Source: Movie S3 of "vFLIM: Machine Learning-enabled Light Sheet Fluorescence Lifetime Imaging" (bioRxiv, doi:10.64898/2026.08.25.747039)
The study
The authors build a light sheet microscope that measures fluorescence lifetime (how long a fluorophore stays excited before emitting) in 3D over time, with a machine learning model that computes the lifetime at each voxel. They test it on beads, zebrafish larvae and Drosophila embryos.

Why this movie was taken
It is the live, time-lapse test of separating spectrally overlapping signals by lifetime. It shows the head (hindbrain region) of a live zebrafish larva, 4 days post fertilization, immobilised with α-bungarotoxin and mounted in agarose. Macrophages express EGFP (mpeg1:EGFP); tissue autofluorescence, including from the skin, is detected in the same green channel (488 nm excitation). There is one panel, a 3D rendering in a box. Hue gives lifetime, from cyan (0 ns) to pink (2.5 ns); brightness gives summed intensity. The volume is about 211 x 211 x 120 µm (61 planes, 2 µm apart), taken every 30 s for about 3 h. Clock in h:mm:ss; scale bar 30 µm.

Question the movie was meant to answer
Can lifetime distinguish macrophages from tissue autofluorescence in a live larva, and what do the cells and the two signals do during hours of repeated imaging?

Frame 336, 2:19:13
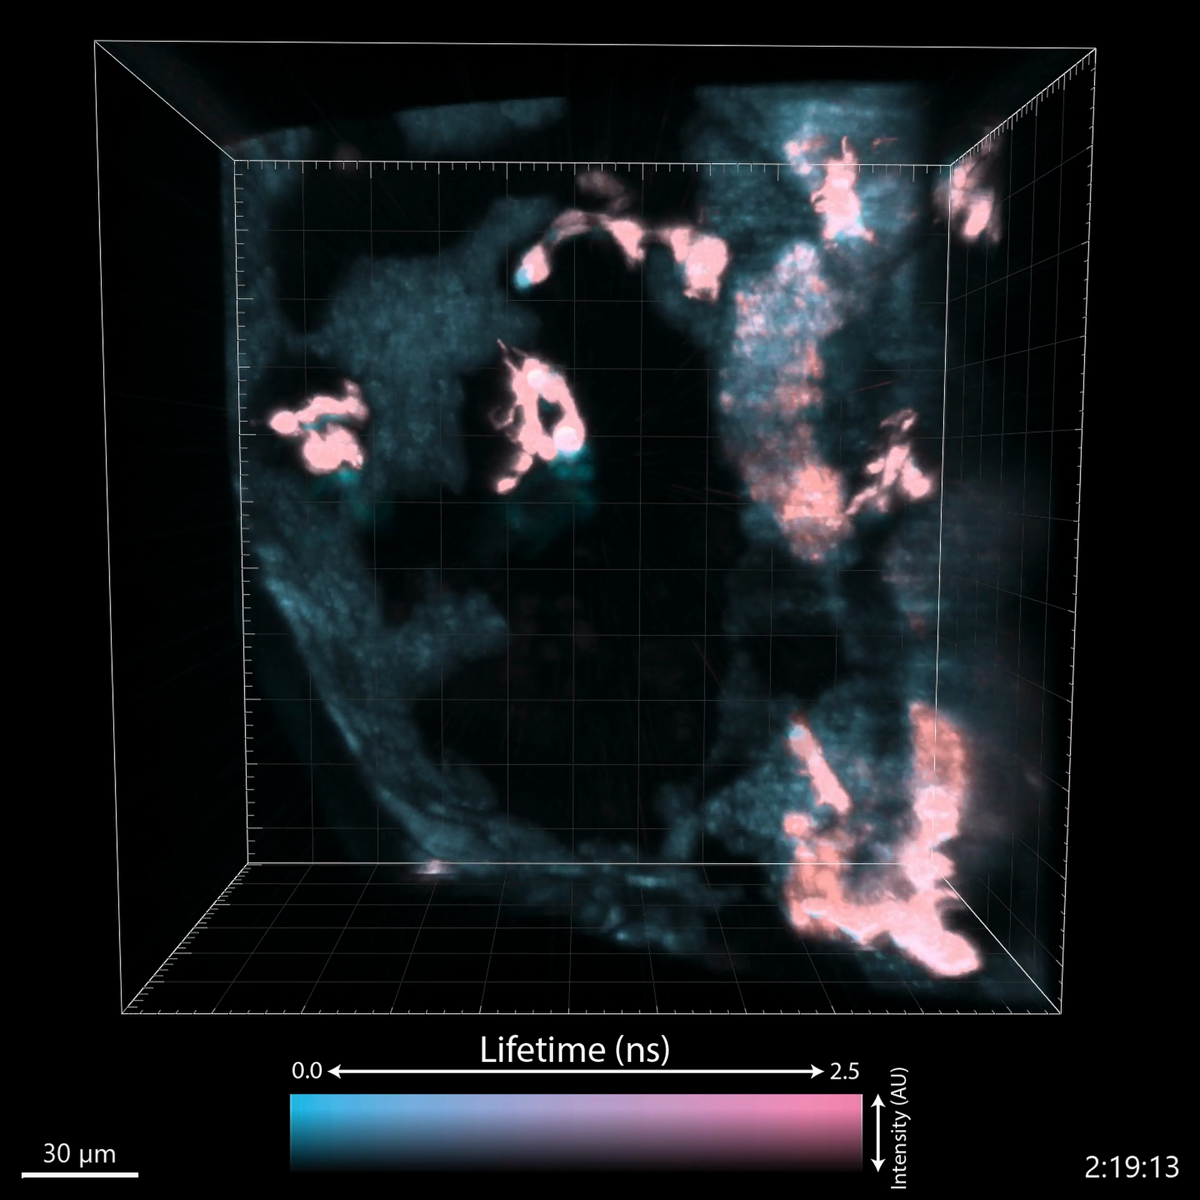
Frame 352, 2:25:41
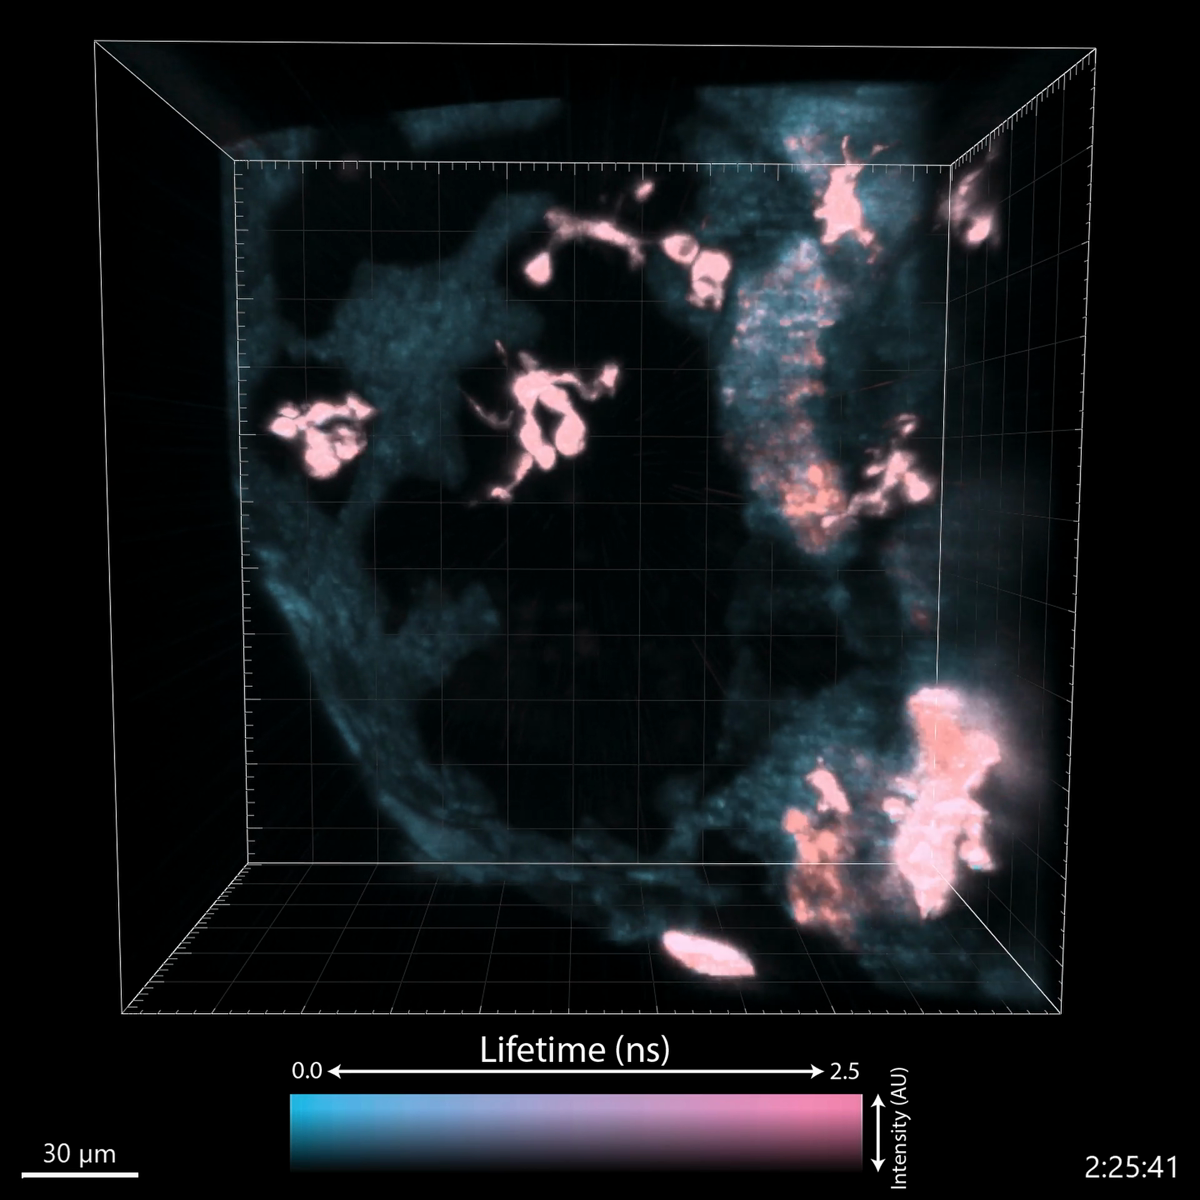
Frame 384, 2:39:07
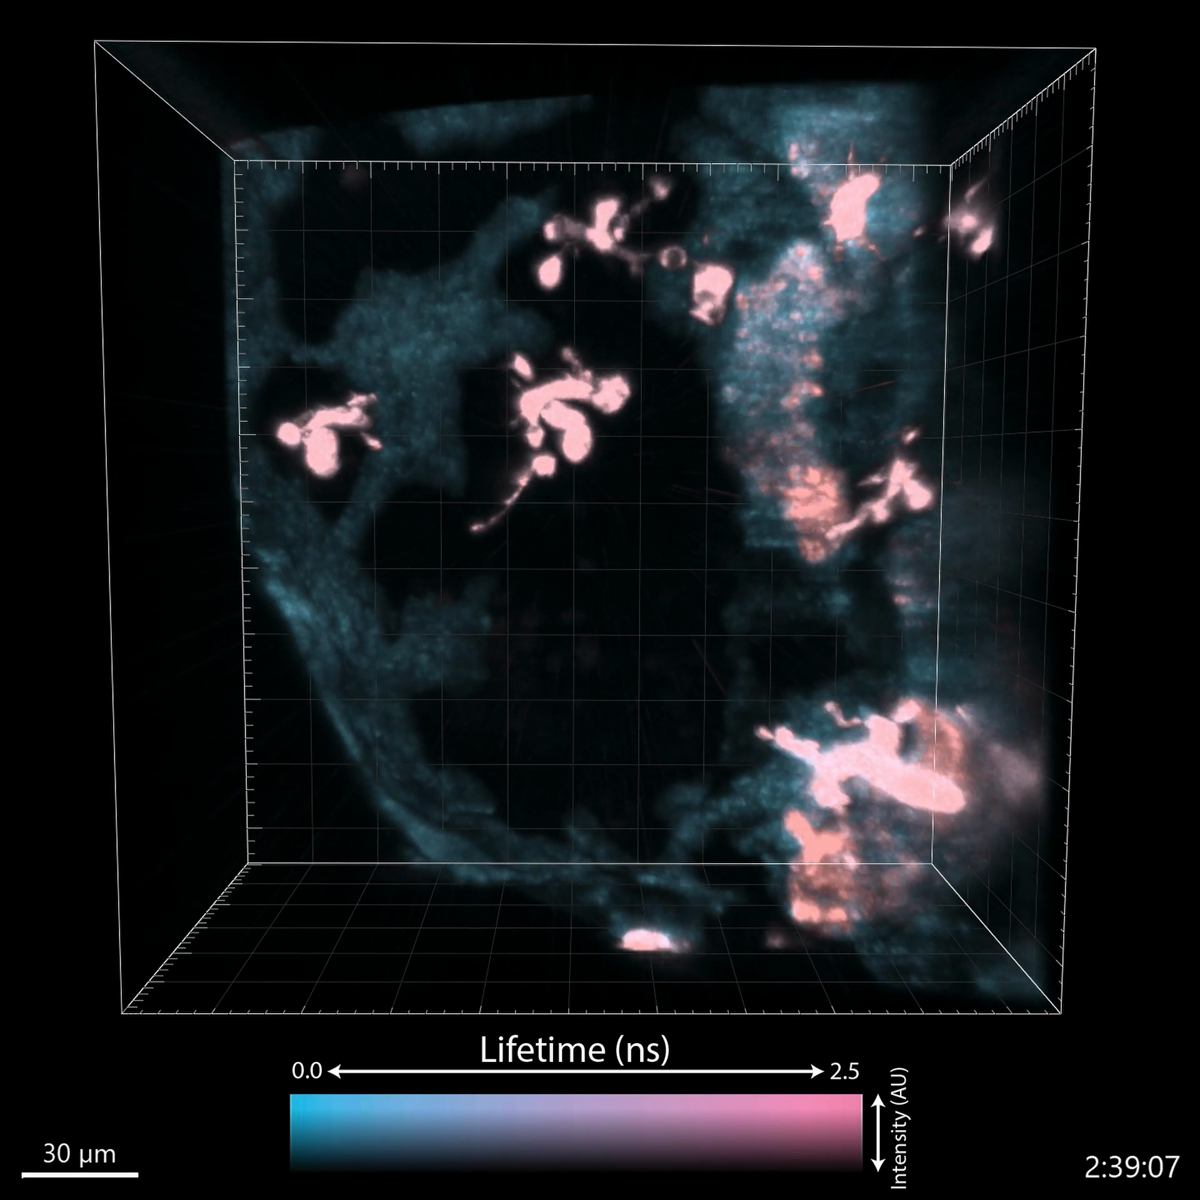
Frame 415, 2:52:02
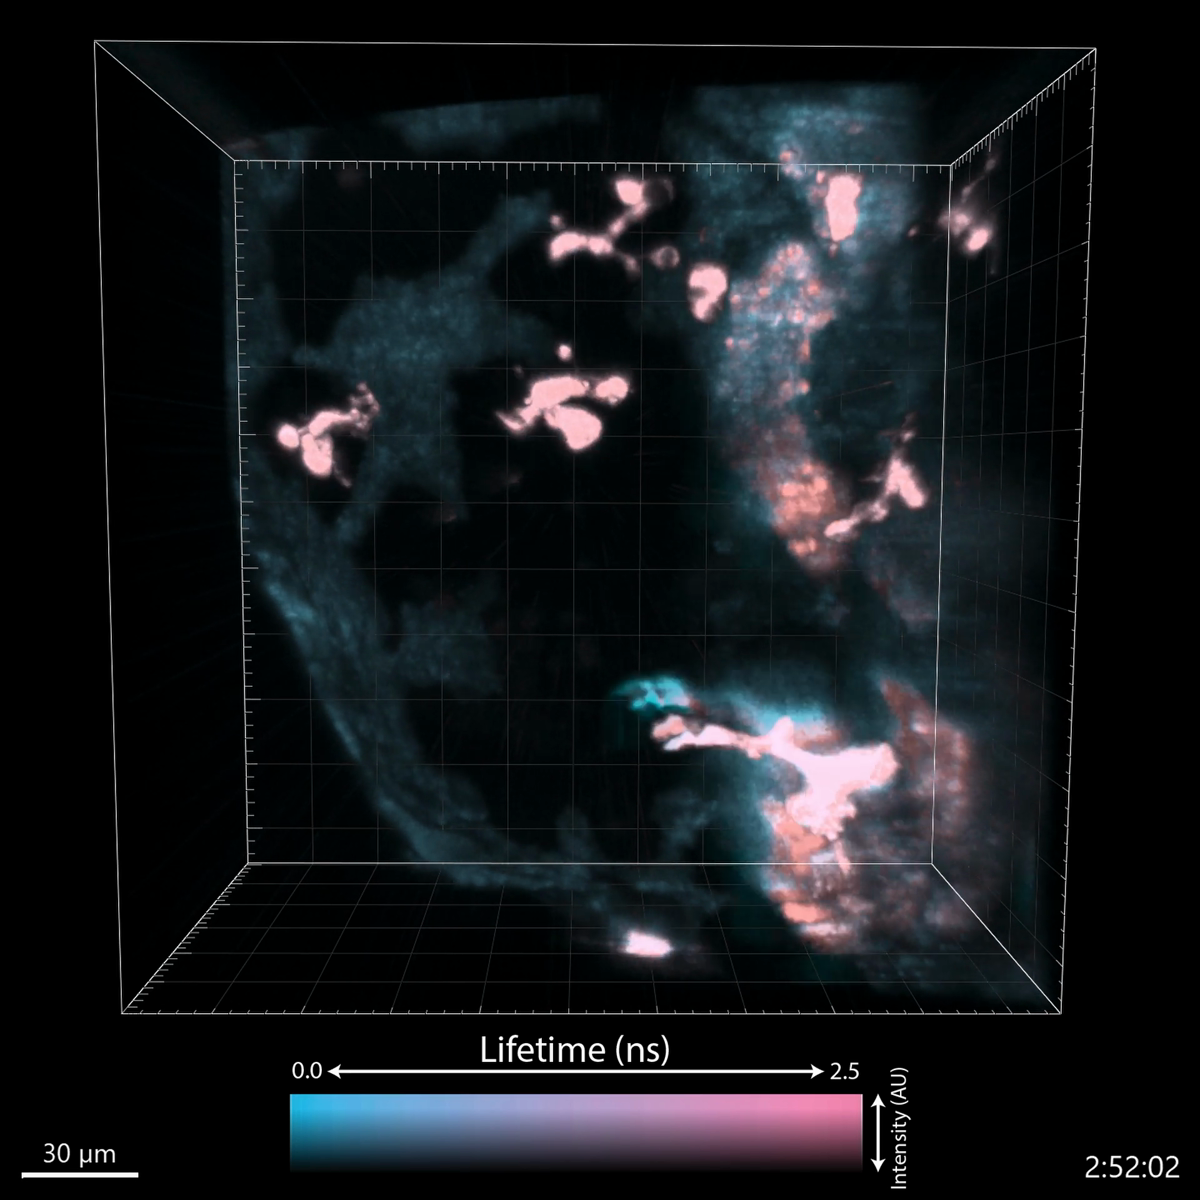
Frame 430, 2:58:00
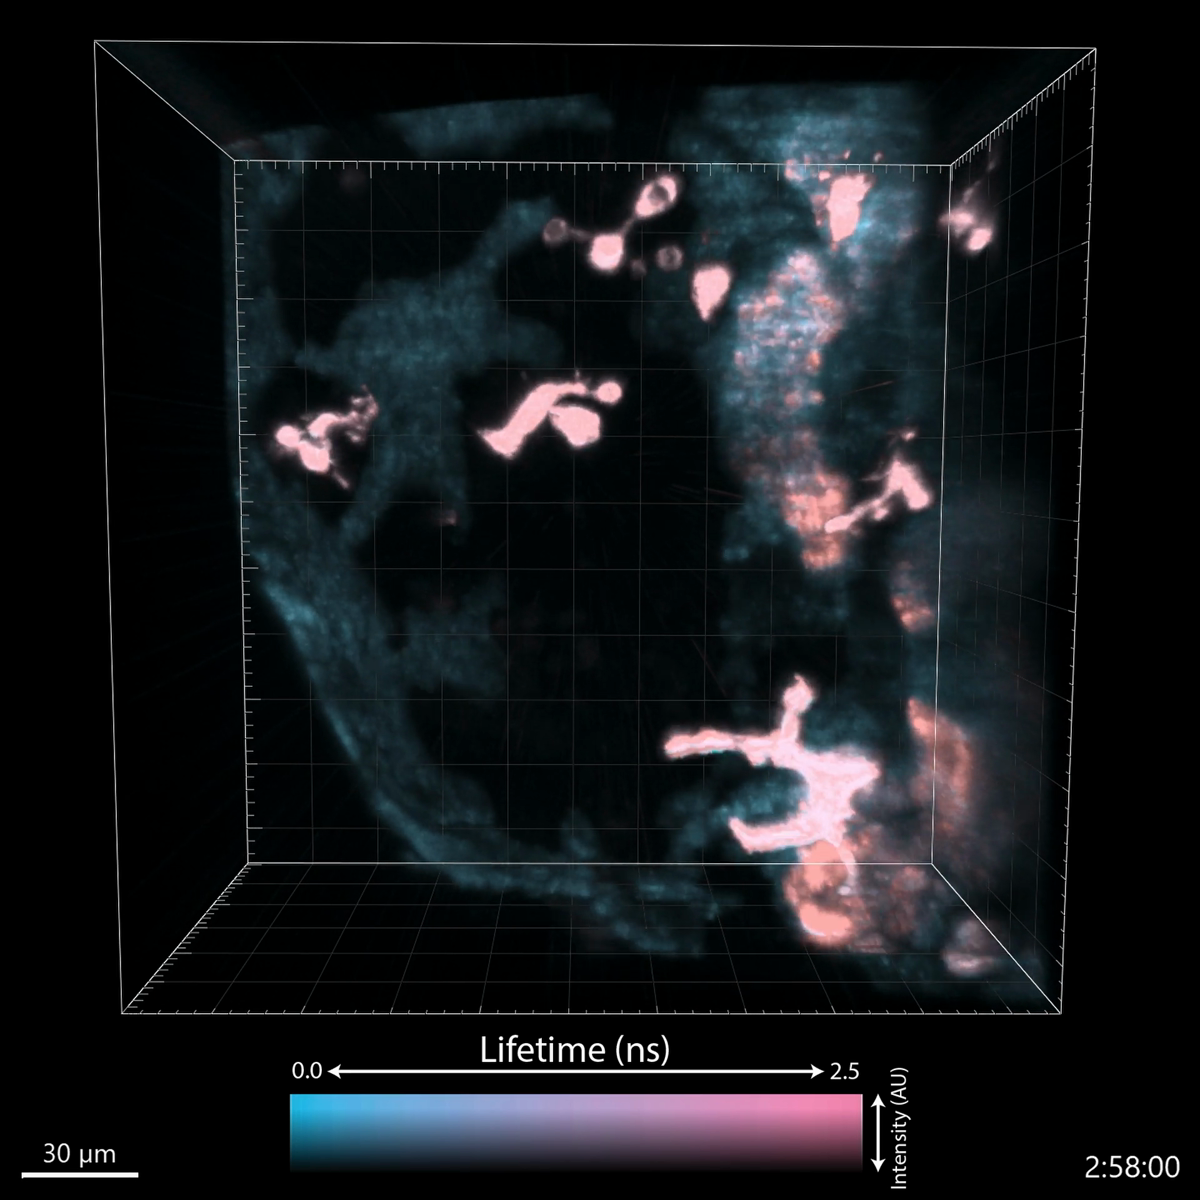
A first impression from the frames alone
A whole macrophage becomes bulbs and hollow shells joined by threads. Seen: at frame 405 the tethered cell is a rod with a terminal bulb. By frame 430 it is a small round central body on thin threads, with a hollow ring at the upper end and a faint ring at the opposite end, and the older junction ring lies nearby. Several hollow compartments at the cell's extremities at once is unusual beside the solid, lobed macrophages in the same volume. Inference: extensive vacuolation or macropinocytosis, pearling after cytoskeletal loss, or early cell damage or death after three hours of imaging. This is the best candidate in the movie for a cell-specific stress response, but the movie ends before the outcome.

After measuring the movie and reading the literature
Brain macrophage carries hollow shells on its branch tips
In one live zebrafish hindbrain, a branched immune cell ends the movie as a rounded body with hollow shells about 4-6 micrometres across on its arms; one neighbour looked much the same an hour into imaging and stayed active, so light damage is not needed to explain it, although what the shells contain was never tested.

The cause of this shape cannot be tested from the movie: there is no label for cargo, nuclei, membranes or death, no raw plane and no unexposed larva. What can be tested is whether the shape is there and whether it belongs to late, heavily exposed cells.

It is there. In frame 430 a round body sits among thin arms with hollow profiles at three places. The upper bulb is clearly hollow (90 centre, 198 rim, nominal 6.2 µm), the right ring less so (69, 104), the left one weakly (76, 89). The right ring is present from about frames 333-353 to the end, but is joined as well to a neighbour as to this cell, so only two of the three shells clearly belong to it.

The first reader's account of its origin needs changing. A solid bulb that hung at the end of an arm for about two hours moves back about 15 µm in about seven minutes (frames 405-422) and becomes the central body. I infer that it is the cell body. Whether all parts are one cell is unproven.

Light damage is not supported. One neighbour had a similar shape at about one hour, with a hollow bulb on a thread, and stayed active; it already held a dark compartment in the first frame. Ring counts show no overall rise over ten bins. Some measurements go the other way: at this cell's location the ring rate rises from zero mid-movie to 0.33, though it began at 0.47, and its thresholded signal is about 30% below frame 300, though not falling after frame 400. Later death is not excluded.

The shape fits known biology better. Zebrafish microglia engulf dying neurons mostly at the tips of long branches (PMC9674339), and most at four days contain EGFP-negative vacuoles (PMC11524473). Macropinosomes would look the same. The mismatch is that published tip phagosomes return to the cell body in about ten minutes and are usually formed one at a time. Here shells coexist and one stays out at least 38 minutes. In the neighbour, the shell's red excess at a fixed position fell from 72 to -37 in about 23 minutes of clock time (frames 145-201), against -30 to -42 in a control patch; movement in z could do the same.

The source paper reports motility and viability but not this event; Fig. 3f shows an earlier, lower crop and Fig. S6 another area. Two assemblies in one larva are too few for a claim about macrophages in general.

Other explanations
Light damage or early death (about 10%). For: end of about 3 h of 488 nm exposure; rounding; about 30% lower thresholded signal than at frame 300. Against: 1 neighbour with a similar shape at about 1 h that stayed active to the end; no overall rise in rings; continuing movement. Later death cannot be excluded.
Shells cast off by living cells (about 13%). For: faint link of the right ring; at the fixed position of the neighbour's shell, red excess fell from 72 (frame 145) to -37 (frame 201), while a control autofluorescence patch changed from -30 to -42, and the cell lived on. Against: links not fully lost; movement in z or collapse into the cell gives the same fading; one event.
Pearling after cytoskeletal loss (about 6%). For: beads on a thread in frames 98-118. Against: a thickened, branching process followed, and pearling alone does not give hollow shells.
Rendering effect, a sheet with a thin centre (about 6%). Against: rings stay round over many minutes and the upper one is strongly hollow. Needs raw planes.
Two touching cells instead of one fits any of these.

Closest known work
Nearest: PMC9674339 (opened in passages; Möller 2022). Same: mpeg1-labelled zebrafish microglia with hollow phagosomes at tips of long branches, SPIM every 30 s. Differs: 3 dpf tectum with membrane and cargo labels; phagosomes reach the soma in about 10 min; one engulfment at a time in controls. Left as new: 2-3 shells coexisting, one staying out at least 38 min, in 1 late assembly.
PMC11524473 (opened in passages). Same: 4 dpf, GFP-negative vacuoles in most microglia. Differs: vacuoles on stalks not described in the passages read; all cells that died contained vacuoles, so vacuoles do not exclude death; shedding from living microglia never seen in their 24-h movies.
PMC9744438 (abstract only): commentary on Möller.
PMC4329815 (abstract only): macropinocytic vacuolation leading to death.

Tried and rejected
First ring detector: too many false hits from gaps. Stricter one: no overall rise, but misses faint rings. Tracking the neighbour's ring slid onto the cell body; replaced by a fixed-position measurement, which confirms fading but not its cause. Path-minimum linkage neither proves nor excludes detachment. Body counting mixes cells, fragments and autofluorescence, so no fraction of cells is given. Intensity sums are limited by saturation. Lifetime in the shells was not tested. Movie S4 too coarse.

